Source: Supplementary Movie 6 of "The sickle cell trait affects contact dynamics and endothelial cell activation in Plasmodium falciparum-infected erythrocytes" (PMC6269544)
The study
The authors perfuse human red blood cells infected with the malaria parasite Plasmodium falciparum (strain FCR3, selected for binding to endothelial cells) through a flow chamber and film how they move over a confluent layer of human dermal microvascular endothelial cells. They compare red cells with normal haemoglobin (HbAA) and sickle cell trait (HbAS), and two parasite stages, trophozoite and schizont, and also build computer simulations of the moving cells.

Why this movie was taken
It is an example of a normal (HbAA) red cell infected with a schizont-stage parasite (about 36 ± 6 h after invasion), used for comparison with a simulation. It is a single-panel phase contrast movie, with no fluorescent marker; grey levels are optical contrast only. The field is a long narrow strip. Wall shear stress 0.03 Pa. Scale bar 20 µm. 81 frames; no clock is printed and the frame interval for this movie is not stated.

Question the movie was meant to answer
How does an infected red cell at this stage move along the surface under flow, and how do its position, orientation and outline change from frame to frame?

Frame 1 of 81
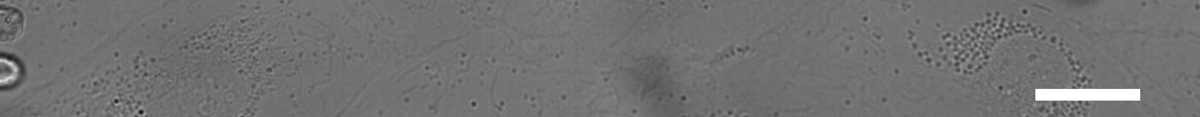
The system is the first step of malaria sequestration: a red cell carrying a mature *P. falciparum* parasite meets the vessel wall under flow. From other work, the parasite exports proteins that build knobs on the host membrane and display the adhesin PfEMP1, which binds endothelial receptors such as CD36 and ICAM-1. Adhesion keeps the infected cell out of the spleen. By the schizont stage the parasite has consumed much of the haemoglobin, filled much of the cell and left the host stiffer and rounder than a normal discocyte. Shear pushes the cell downstream while short-lived bonds form at its front and break at its rear, so its shape and knob distribution should decide whether it rolls, flips, slides or stops.

Here the endothelial cells form a thin, spread floor, with granules, probably vesicles or lipid droplets, clustered around what look like nuclear regions. Two cells about 6–7 µm across lie at one end of the strip, both partly outside it. One is strongly refractile and rounded; the other is flatter in contrast, slightly angular and has internal texture, compatible with a parasite. Which is the tracked schizont is not yet certain, and one frame cannot show whether either is bound. The endothelium ahead is free of in-focus red cells.

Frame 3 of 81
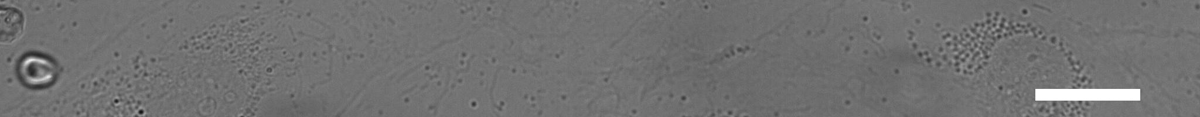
The refractile infected cell is travelling along the endothelium and turning as it goes, which makes it the probable tracked schizont. It advances about 3 µm in each frame step, roughly 6–7 µm in all, without a visible pause. Its interior changes from a bright oval to an uneven ring around a dark spot, and its outline becomes slightly pointed downstream. The spot may be the parasite with its haemozoin, though focus and refraction could also produce it. Rolling without slip over this distance would turn a cell of this size by about a third of a revolution, so rolling or flipping fits, but two steps cannot exclude sliding.

The flatter, textured neighbour stays in place under the same flow, so it is probably firmly bound. A defocused shadow, probably a cell higher in the stream, appears to move several times farther per frame. The tracked cell's slower travel is expected near the wall and fits transient bonds, but does not prove adhesion.

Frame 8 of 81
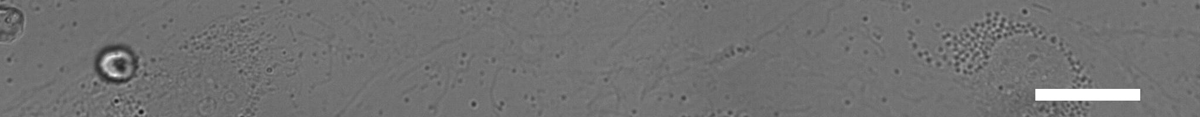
The infected cell keeps moving over the endothelium at an almost constant pace and seems to turn about an axis across the flow. It advances about 3 µm per frame, 15 µm in all, with roughly 1 µm of sideways drift and no stop or jerk, even as it reaches the granule-rich part of an endothelial cell. The dark interior spot shifts from the upstream side to the downstream side of the cell, as a feature above its axis would in forward rolling.

No-slip rolling over this distance would give about two-thirds of a turn. The spot moves only about 1.5 µm relative to the cell, so it lies near the axis, its contrast marks different parts in turn, or the cell also slips. The outline, slightly pointed before, becomes nearly round, probably because a fairly stiff cell presents another side.

The out-of-focus shadow moves about nine times faster, while the textured neighbour stays put. Steady travel fits rapid bond turnover or near-wall drag alone.

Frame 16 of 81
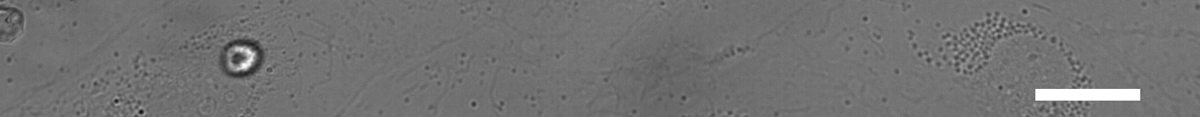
The infected cell continues turning as it crosses the granule-rich endothelium. The dark interior region, probably the parasite with its haemozoin, sits toward the downstream edge through frames 9–12, then passes through the centre to the upstream side by frame 16. Forward rolling would carry a feature this way beneath the axis, so the reversal of the earlier shift supports rotation over plain sliding.

The cell travels about 24 µm, a little more than its own circumference, so rolling without slip would give roughly one turn. The spot shows only about half a cycle, suggesting some slip, unless different internal features were mistaken for one. The outline goes from near-round to slightly oblong and oblique, then round and mildly oblique again, as expected of a stiff, not quite spherical cell showing different sides.

The pace rises from about 2.8 to 3.3 µm per frame at frames 13–14, as the cell leaves the first granules for a smoother patch between them, probably around the nucleus, and eases to 3.1 by frame 16. The endothelium may be thicker there and lift the cell into slightly faster flow. The granules look unchanged after it passes, so they neither hold the cell nor are visibly displaced. Adhesion remains unproven.

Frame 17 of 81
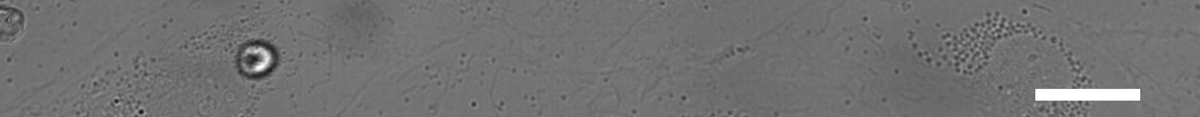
The infected cell keeps up its steady travel, advancing about 3 µm in this single step with almost no sideways drift, so no bond has lasted long enough to arrest or visibly swing it. Rolling without slip would turn a cell this size by roughly 50° over that distance. Its interior does rearrange: the bright material around the dark spot, probably cytoplasm beside the parasite and its haemozoin, is redistributed, while the spot stays near the centre or slightly upstream. This is compatible with continued turning, but one step cannot separate rolling from rolling with slip. The outline remains nearly round, as expected of a stiff schizont-stage cell.

Higher in the stream, defocused cells probably cross much faster: one new shadow appears just ahead of the tracked cell, and a faint one now darkens the view over the distant granule-rich endothelial cell. Those granules keep their arrangement, so that darkening is not an endothelial response. The textured neighbour remains held in place.

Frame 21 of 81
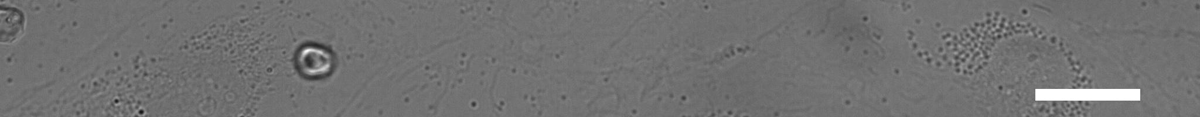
The infected cell rolls or tumbles off the granule-rich part of the endothelial cell onto thinner, spread endothelium and slows as it does so. It covers about 11 µm with negligible sideways drift, its pace falling from nearly 3 µm to about 2.7 µm per frame, below the 3.1–3.3 µm it reached over the granule-rich cell. The change of surface therefore matters a little, probably because the cell comes down off thicker endothelium into slower flow nearer the wall, although slightly more bonding would also slow it. Nothing holds it.

Rolling without slip would give about half a turn. The bright interior ring opens on its upstream side, becomes an irregular lobe, then closes around a dark region again by frame 21, still lying toward the upstream side. A feature that had passed below the axis and was rising behind it would stay there. Full no-slip rolling would have carried it farther, so the cell probably slips. The outline goes from round to slightly elongated along the flow, then faintly angular, probably different aspects of a stiff, irregular cell.

Two defocused cells pass overhead at about 30 µm per frame, roughly eleven times faster. The textured neighbour stays anchored. Travel without a halt still cannot distinguish rapid bond turnover from near-wall drag.

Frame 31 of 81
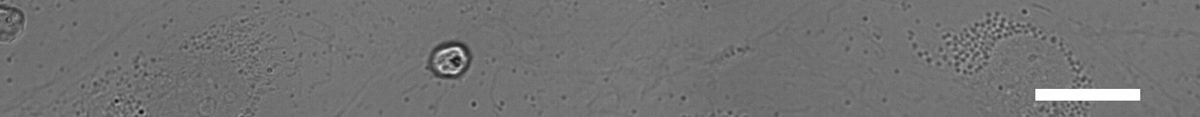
The infected cell keeps turning as flow carries it across thin endothelium, probably slipping as well as rolling. It advances about 26 µm at a steady 2.6 µm per frame, slightly slower than before, without arrest or lasting sideways drift. No-slip rolling would give a little over one turn, yet the dark interior region makes only one slow passage, from slightly upstream through the centre to the downstream side by frames 28–29, as a feature above the axis would. It was last downstream around frames 9–12. If this is the same feature, one turn takes roughly 50 µm, about twice the cell's circumference. Such slip would be expected of a cell carried close to the wall with few effective bonds, although mistaken features could mislead.

By frame 31 the dark region is compact and sharp, probably haemozoin presented at a better angle or focus. The outline alternates between near-round and obliquely oblong, consistent with a stiff, irregular schizont-stage cell turning. The textured neighbour stays anchored.

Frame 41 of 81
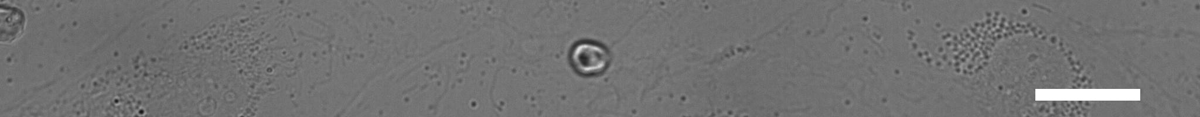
The infected cell carries its dark interior region, probably the parasite's haemozoin, beneath its axis, completing the other half of the turn that began before frame 31. The region moves from the downstream side through the centre at frames 33–34 to the upstream side by frame 36, the direction forward rolling gives a feature near the wall. It is compact and sharp on this passage, then blurs and by frame 41 lies nearer the centre in a bright ring. If focus is near the endothelium, this fits haemozoin passing close to the wall and then rising, although refraction could mimic it.

The region was last clearly upstream near frame 16, so one turn again takes roughly 50 µm, strengthening the case for rolling with slip. The cell covers about 26 µm at 2.6 µm per frame, without arrest or much sideways drift, so no bond visibly holds it. The oblong outline becomes rounder, then slightly angular, fitting a stiff, irregular cell turning.

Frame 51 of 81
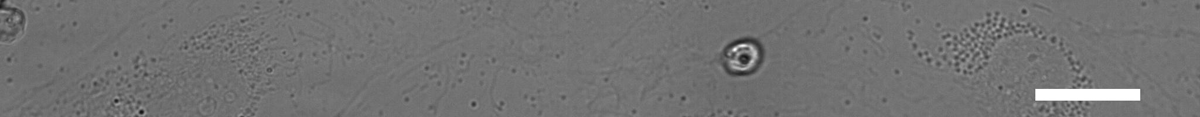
The infected cell completes another turn, probably rolling with slip over the endothelium. Its dark region, probably the parasite's haemozoin, moves from near the centre at frames 42–43 to the downstream edge by frames 46–48, as a feature above the axis would. It then sharpens into a compact spot and returns to the centre by frame 51, now probably beneath the axis. The same sharp, central spot was last seen at frames 33–34, about 50 µm back. That is a third estimate of roughly 50 µm per turn, about twice the cell's circumference, so a repeating rotation now looks more likely than chance changes in contrast.

The oblong outline also reverses its oblique tilt between about frames 43 and 49–51, as expected if a stiff, asymmetric cell makes about half a turn around a cross-stream axis.

The cell covers about 30 µm. Its pace is steady near 2.7 µm per frame until frame 45, jumps by about a fifth to 3.3 µm at frame 46, and settles back to about 3 µm by frames 50–51 as it meets a short row of endothelial granules. A patch of weaker adhesion, a slight rise in the surface or a brief quickening of the flow could each do this, and no comparable cell near the wall is in view to tell them apart. It neither catches nor drifts sideways, so no bond visibly holds it, while the textured neighbour stays anchored.

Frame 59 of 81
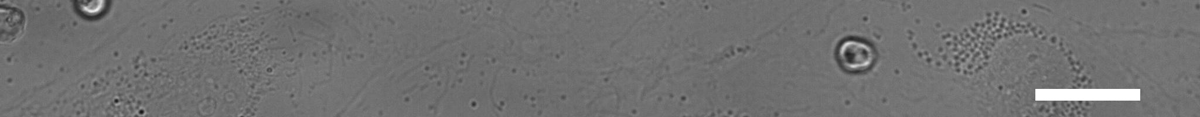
The infected cell carries its dark region, probably the parasite's haemozoin, beneath its axis again, continuing the slow roll with slip. The region leaves the centre after frame 52, lies clearly upstream by frames 54–56, then blurs and breaks into less distinct patches by frame 59, as expected if it rises away from the wall. It last reached the upstream side at about frame 36, roughly 50 µm back, so the repeat distance holds. The outline goes from obliquely oblong to nearly round, then angular with the opposite tilt. The cell advances about 22 µm at 2.7 µm per frame with little sideways drift, leaving the short granule row unchanged.

A second refractile cell enters from upstream at about 2.5 µm per frame, passing close beside the anchored textured neighbour without visibly stopping. Its infection status is unknown. This shared pace suggests near-wall shear largely sets the speed, though similar rapid bond turnover could produce it too.

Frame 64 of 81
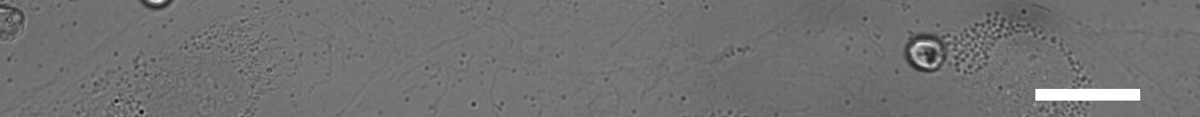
The infected cell keeps rolling with slip, now carrying its dark region, probably the parasite's haemozoin, over the top of its axis. The region gathers into one patch slightly upstream at frame 60, then lies toward the downstream side by frame 63 and remains there at frame 64. It last reached this position at about frame 45, roughly 51 µm back, which fits the earlier 50 µm per turn. The outline passes from pointed downstream to obliquely oblong, then angular, as expected of a stiff, irregular cell turning.

The cell covers about 13 µm at 2.7 µm per frame and passes onto the first outlying granules of the next endothelial cell without slowing or drifting sideways. Contact with this new surface therefore produces no visible capture.

The second refractile cell keeps its 2.5 µm per frame while drifting sideways until only its margin shows at the strip edge, so the anchored neighbour did not hold it. A defocused cell passes overhead about ten times faster; its shadow explains the darkening over the granules, whose arrangement is unchanged.

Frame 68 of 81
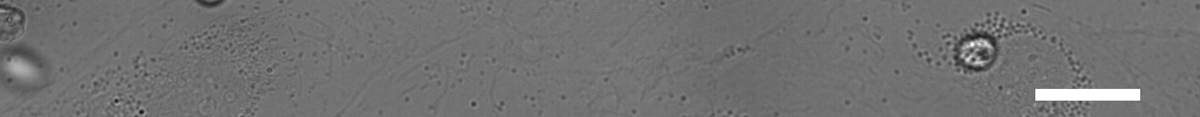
The infected cell keeps rolling with slip as it crosses the dense granules of the next endothelial cell and reaches the edge of its smooth, probably nuclear region. Its dark region, probably the parasite's haemozoin, reaches the downstream side at frames 65–66 and stays there as it breaks into patches by frame 68, about where a feature passing over the front would be. The mottled interior could instead be partly granules seen through the cell. Its angular outline becomes nearly round, as another side of a stiff cell would.

The cell slows over the granules. It covers nearly 10 µm in steps of about 2.4–2.5 µm, down from 2.8 µm at frame 64 and its slowest so far. The second refractile cell, grazing the strip edge, keeps about 2.6 µm per frame through the same frames, so the flow itself has not slackened and the slowing belongs to this surface. Rising endothelium on the approach to the nucleus or slightly longer-lived bonds could each explain it, and no arrest or sideways swing shows capture. Granules reappear behind it and keep their arrangement ahead, so its passage does not visibly disturb them.

A defocused cell, higher in the stream, enters close beside the anchored textured neighbour.

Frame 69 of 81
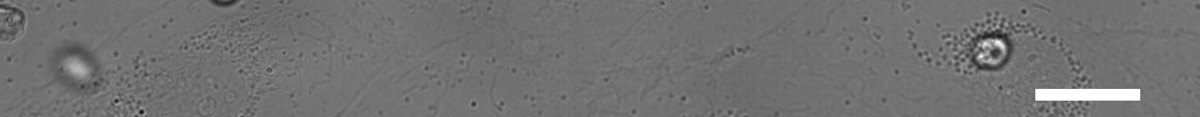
The infected cell keeps moving along the endothelium without capture, advancing about 2.8 µm from the granules onto the smooth, probably nuclear region of the endothelial cell. That is back within its usual pace, so the slower steps in the last interval did not develop into a lasting hold by this surface. Its patchy interior rearranges and its outline becomes slightly oblique, compatible with continued roll with slip, though one step cannot show the direction of turning. The second refractile cell, still grazing the strip edge, advances about as far, again consistent with near-wall shear setting both speeds.

A defocused cell passes the textured neighbour and travels about 11 µm in this step, roughly four times faster than the infected cell but well below the 30 µm seen for earlier overhead cells. It is probably carried at an intermediate height, since flow speeds up away from the wall. The neighbour stays in place with its outline unchanged, as expected of a firmly bound cell.

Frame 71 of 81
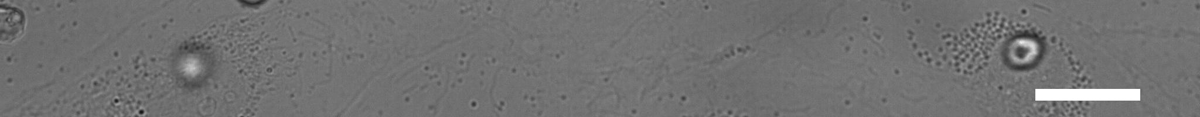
The infected cell continues its slow roll with slip, carrying its dark region, probably the parasite's haemozoin, beneath its axis. The region lies downstream at frame 69, near the centre at frame 70 and upstream at frame 71. Its last comparable central passage was at frames 51–52, about 50 µm back, so the repeat distance of roughly twice the circumference holds again.

The patchy interior clears into a smooth ring once the cell leaves the dense granules. The mottling at frames 68–69 therefore probably came largely from endothelial granules seen through it. The ring stays soft, without the compact dark spot and fine rings seen at this stage of the turn over thin endothelium, but much as it looked on the earlier granule-rich cell at frames 14–15. The cell is probably raised out of focus by thicker endothelium around the nucleus.

It advances about 2.9 then 3.5 µm over the smooth, probably nuclear region, the second step its longest so far. The refractile cell at the strip edge keeps 2.7 µm and the defocused cell about 11 µm per frame, so the flow has not quickened. A cell lifted into faster flow, or one with fewer bonds here, would behave this way. The uncovered granules show no visible displacement, and the textured neighbour stays anchored.

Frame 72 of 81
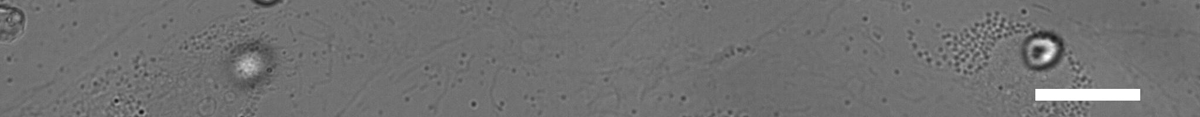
The infected cell makes its longest step of the movie so far, about 3.6 µm, as it rolls with slip across the smooth, probably nuclear region toward the granules on the far side. This second long step in a row is well above its usual 2.5–3 µm. The refractile cell at the strip edge advances only 2.7 µm, so the quickening belongs to this cell and the surface beneath it, not to the flow. Having been slow on the near side of this endothelial cell, it probably now rides on or comes off raised endothelium in faster fluid, though loss of short-lived bonds could also release it.

The dark region, probably the parasite's haemozoin, lies farther upstream in a ring that is brightest downstream, and the outline becomes slightly angular. This continues the passage beneath the axis and behind it. The cell does not drift measurably sideways, and no bond visibly holds it.

The defocused cell again travels about 11 µm, as expected of a cell carried in faster flow farther from the wall. Endothelial granules stay in place as it passes and remain visible through it, so its mottling is optical overlap, not internal structure or contact with the endothelium. The textured neighbour stays anchored.

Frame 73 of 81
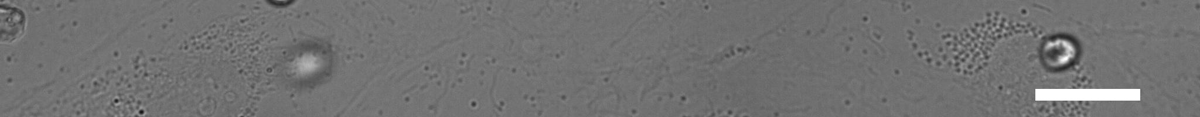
The infected cell keeps moving along the endothelium without capture, advancing about 3.3 µm from the smooth, probably nuclear region onto the granules at its far side. This is a third long step but shorter than the last, so the quickening over this endothelial cell is beginning to fade. The cell at the strip edge keeps about 2.7 µm, which again makes the change local. A cell coming down off the thicker part of the endothelium would slow in this way, though bonds re-forming cannot be excluded. Its bright ring breaks into uneven patches and its outline becomes rounder. Roll with slip would do this, but the cell now overlaps granules, so the patches cannot be assigned to the parasite or used to judge turning.

The defocused cell again travels about 11 µm and leaves the granule-rich endothelium. Its centre now looks smooth, confirming that its mottling came from granules seen through it, and those granules hold their positions behind it. Its unchanged speed fits free transport above the surface. The textured neighbour stays anchored.

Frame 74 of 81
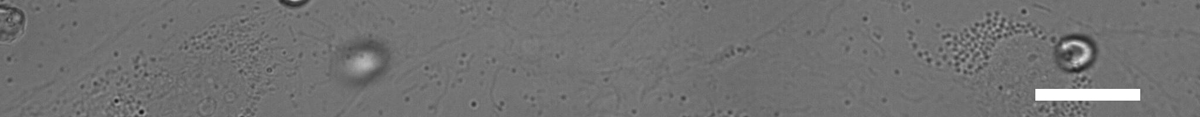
The infected cell keeps rolling with slip at the far margin of the smooth, probably nuclear region, and this endothelial surface still does not capture it. It advances about 3.0 µm, down from a peak near 3.6 µm two steps earlier, with only about 0.2 µm of sideways drift. The spurt over the raised-looking centre of this cell is therefore ending as it reaches the margin, which fits a dependence on surface height better than a lasting loss of bonds.

Its patchy interior becomes a bright crescent around a dark region that opens toward the upstream side. If that region is the parasite's haemozoin, it has passed beneath the axis, as forward rolling predicts after its central position at frame 70. It was last clearly upstream at frames 54–56, roughly 50 µm back, which supports the same repeat distance, although nearby granules still add uncertainty.

The defocused cell travels about 10.5 µm over thin endothelium, as expected higher in the shear. The cell at the strip edge advances about 2.6 µm, and the textured neighbour stays anchored.

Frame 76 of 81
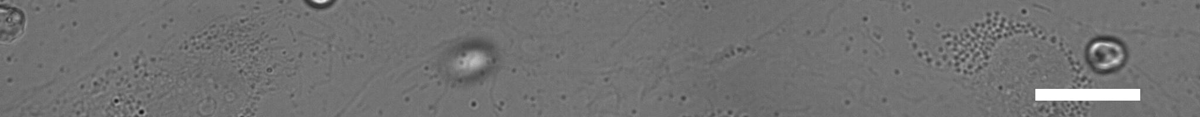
The infected cell rolls, probably still with slip, off the last granules of this endothelial cell onto thinner endothelium and settles back to its usual pace. It advances about 2.9 µm in each of two steps with only slight sideways drift. The spurt has ended as the cell leaves the area around the nucleus, which supports the idea that the endothelial surface, probably through its height, set the change of pace. Nothing holds the cell.

The crescent that opened upstream becomes an oblique bright lobe, then a ring with small dark patches still lying toward the upstream side. If the dark region is the parasite's haemozoin, it is behind the axis and has not yet come over the top, as it appeared to do for several frames after 54–56. The cell is now clear of the granules, so this ring belongs to the cell itself. The outline goes from nearly round to oblong and back, fitting a stiff, irregular cell turning.

The defocused cell keeps about 10 µm per frame, and endothelial granules seen through it stay in place. The cell at the strip edge holds 2.5 µm per frame, and the textured neighbour stays anchored.

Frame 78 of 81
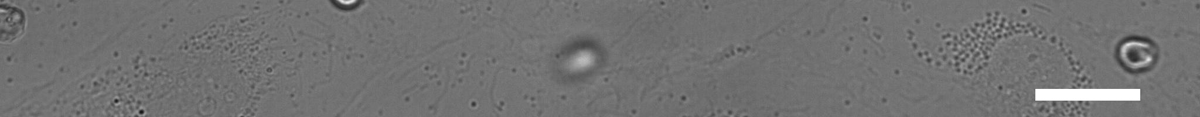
The infected cell keeps rolling, probably with slip, over the thin endothelium beyond the granules, and this surface does not capture it either. It advances about 2.8 then 3.0 µm with almost no sideways drift, so no bond lasts long enough to halt or swing it. Its dark patches, probably the parasite's haemozoin, join into one wider dark region that moves in from the upstream side but still lies slightly upstream of the centre at frame 78, inside a ring that is brighter upstream and opens downstream. This is the shift expected as the region starts over the top of the axis. The cell looked almost the same at frame 60, about 51 µm back, so the repeat distance holds once more. The outline becomes briefly angular and then rounded again, as a stiff, irregular cell would look while turning.

The defocused cell still covers about 10 µm per frame and becomes more compact, perhaps because it is also tumbling in the shear. The cell at the strip edge holds 2.5 µm per frame, and the textured neighbour stays anchored.

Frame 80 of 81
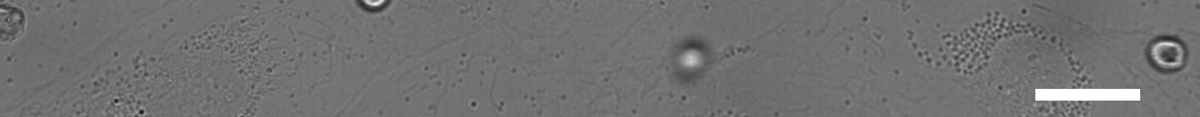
The infected cell nears the end of the strip still moving and uncaptured, probably still rolling with slip over thin endothelium. It advances about 3.0 then 2.9 µm with little sideways drift. Its dark region, probably the parasite's haemozoin, crosses the centre at frame 79 and lies slightly downstream by frame 80, losing contrast within a broad bright ring, while the outline becomes squarer. A feature passing over the top of the axis would move this way, and the cell looked much the same at frames 61–62, about 52 µm back.

The cell has now crossed roughly 220 µm of endothelium, a little over four turns at the estimated 50 µm each, without a visible arrest. Any bonds must therefore have been too brief or weak to hold it, and near-wall shear alone remains possible.

The cell at the strip edge keeps about 2.6 µm per frame, and the defocused cell about 10 µm, now looking rounder, perhaps through tumbling. A faint shadow, probably from a much faster cell overhead, darkens the granule-rich endothelium without changing the granules' arrangement. The textured neighbour stays anchored.

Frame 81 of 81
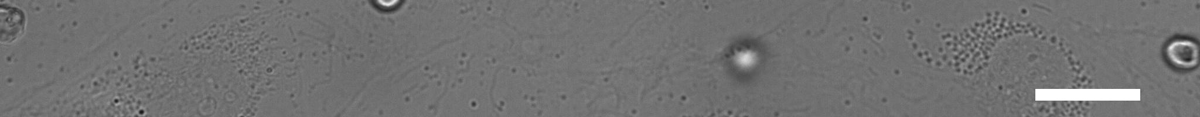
The infected cell reaches the end of the filmed stretch still moving, never having been captured. It advances just under 3 µm in this last step with little sideways drift, and its leading margin meets the end of the strip. The squarish ring becomes smoother and brighter with an oblique outline, as a stiff, irregular cell would look while turning, though its edge is partly cut off and one step gives no direction.

Across the movie, the same views of the cell recur every 18–19 frames, about 51 µm, through more than four turns. That is a little over twice its circumference, so it turns at about 0.4–0.5 of the no-slip rate. Spheres and cells carried freely near a wall turn at roughly 0.4–0.7 of that rate in models and measurements (PMC4968475). The observed slip therefore fits near-wall transport, with bonds absent or too weak to enforce rolling. Without the frame interval, its speed cannot be compared with that of a free cell, so transient adhesion is not excluded.

The cell at the strip edge advances a similar 2.5 µm and the defocused cell about 10 µm. The endothelial granules hold their arrangement, and the textured neighbour stays anchored.

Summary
A red cell carrying a mature *P. falciparum* schizont rolls with slip along the endothelium under shear. From other work, knobs displaying PfEMP1 can bind endothelial receptors; no bonds are visible here. From frame 1 to 81 the cell travels about 225 µm at 2.4–3.6 µm per frame and is never captured. It crosses granule-rich endothelium (about frames 8–17), thin endothelium, then a second granule-rich cell and its probable nuclear region (64–75). It quickens over the smooth patch of the first cell (13–16), again at 46–49, and most over the second, where it slows to 2.4 µm on the granules (65–68) and then reaches 3.5–3.6 µm over the probable nucleus (71–72). Its dark interior region, probably the parasite and haemozoin, swings downstream and back while the outline varies around a near-round form, and the same views recur every 18–19 frames. One turn takes about 51 µm, a little over twice the circumference. A textured neighbour stays anchored, creeping only about 0.2 µm, while defocused cells higher in the stream travel 4–11 times faster or more. Wall shear alone could drive this motion; brief bonds remain possible.

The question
The movie answers most of this. Position is clear: the infected cell advances without a stop, with about 4 µm of sideways drift in total, mostly in the first half. The outline is also fairly clear: it alternates among near-round, oblong and angular, without the marked edge-on/face-on change of a flipping disc (frames 21, 64, 73, 81). The authors' trophozoite movie does show such changes, and that cell finally stops. Orientation is inferred, but well: whole-cell views repeat through more than four turns, and the dark region is sharpest while moving from downstream to upstream over thin endothelium (31–36, 50–54), as forward rolling predicts if focus lies near the wall. Granules obscure the interior around frames 66–69 and 73. The movie does not show whether bonds form, and without the frame interval it gives no absolute speed.

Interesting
First, the cell turns at only about 0.4–0.5 of the no-slip rate, within the range for spheres and cells carried freely near a wall (PMC4968475). It needs about seven cell diameters per turn. The authors' simulated adhering schizont needs about three, close to no-slip, if each cycle of its shape is half a turn. This schizont may therefore be weakly bound or unbound. Confidence in the turning distance is high, in weak binding moderate to low. Tests: record the frame interval, and compare uninfected cells and cells with PfEMP1 blocked.

Second, the slowing and spurt at frames 65–73 are local, because another near-wall cell keeps about 2.6 µm per frame meanwhile. Over both probable perinuclear regions the turning cell also looks softer than at the same stage over thin endothelium, as if raised out of focus. Thicker endothelium may lift it into faster flow; patchy adhesion is the alternative. The spurt at 46–49 has no such sign and is unexplained. Confidence in the changes of pace is high, in their cause low. Tests: map surface height, stain CD36 and ICAM-1, and track many cells over the same endothelium.

Third, the textured neighbour stays anchored while a second refractile cell, of unknown infection status, passes at about 2.5 µm per frame. Cells in one flow may differ in stage, knobs or PfEMP1, or the neighbour may simply not be infected. Confidence in the contrast is high, in its cause low. Tests: stain parasite DNA and PfEMP1, then raise shear or add blocking antibodies.

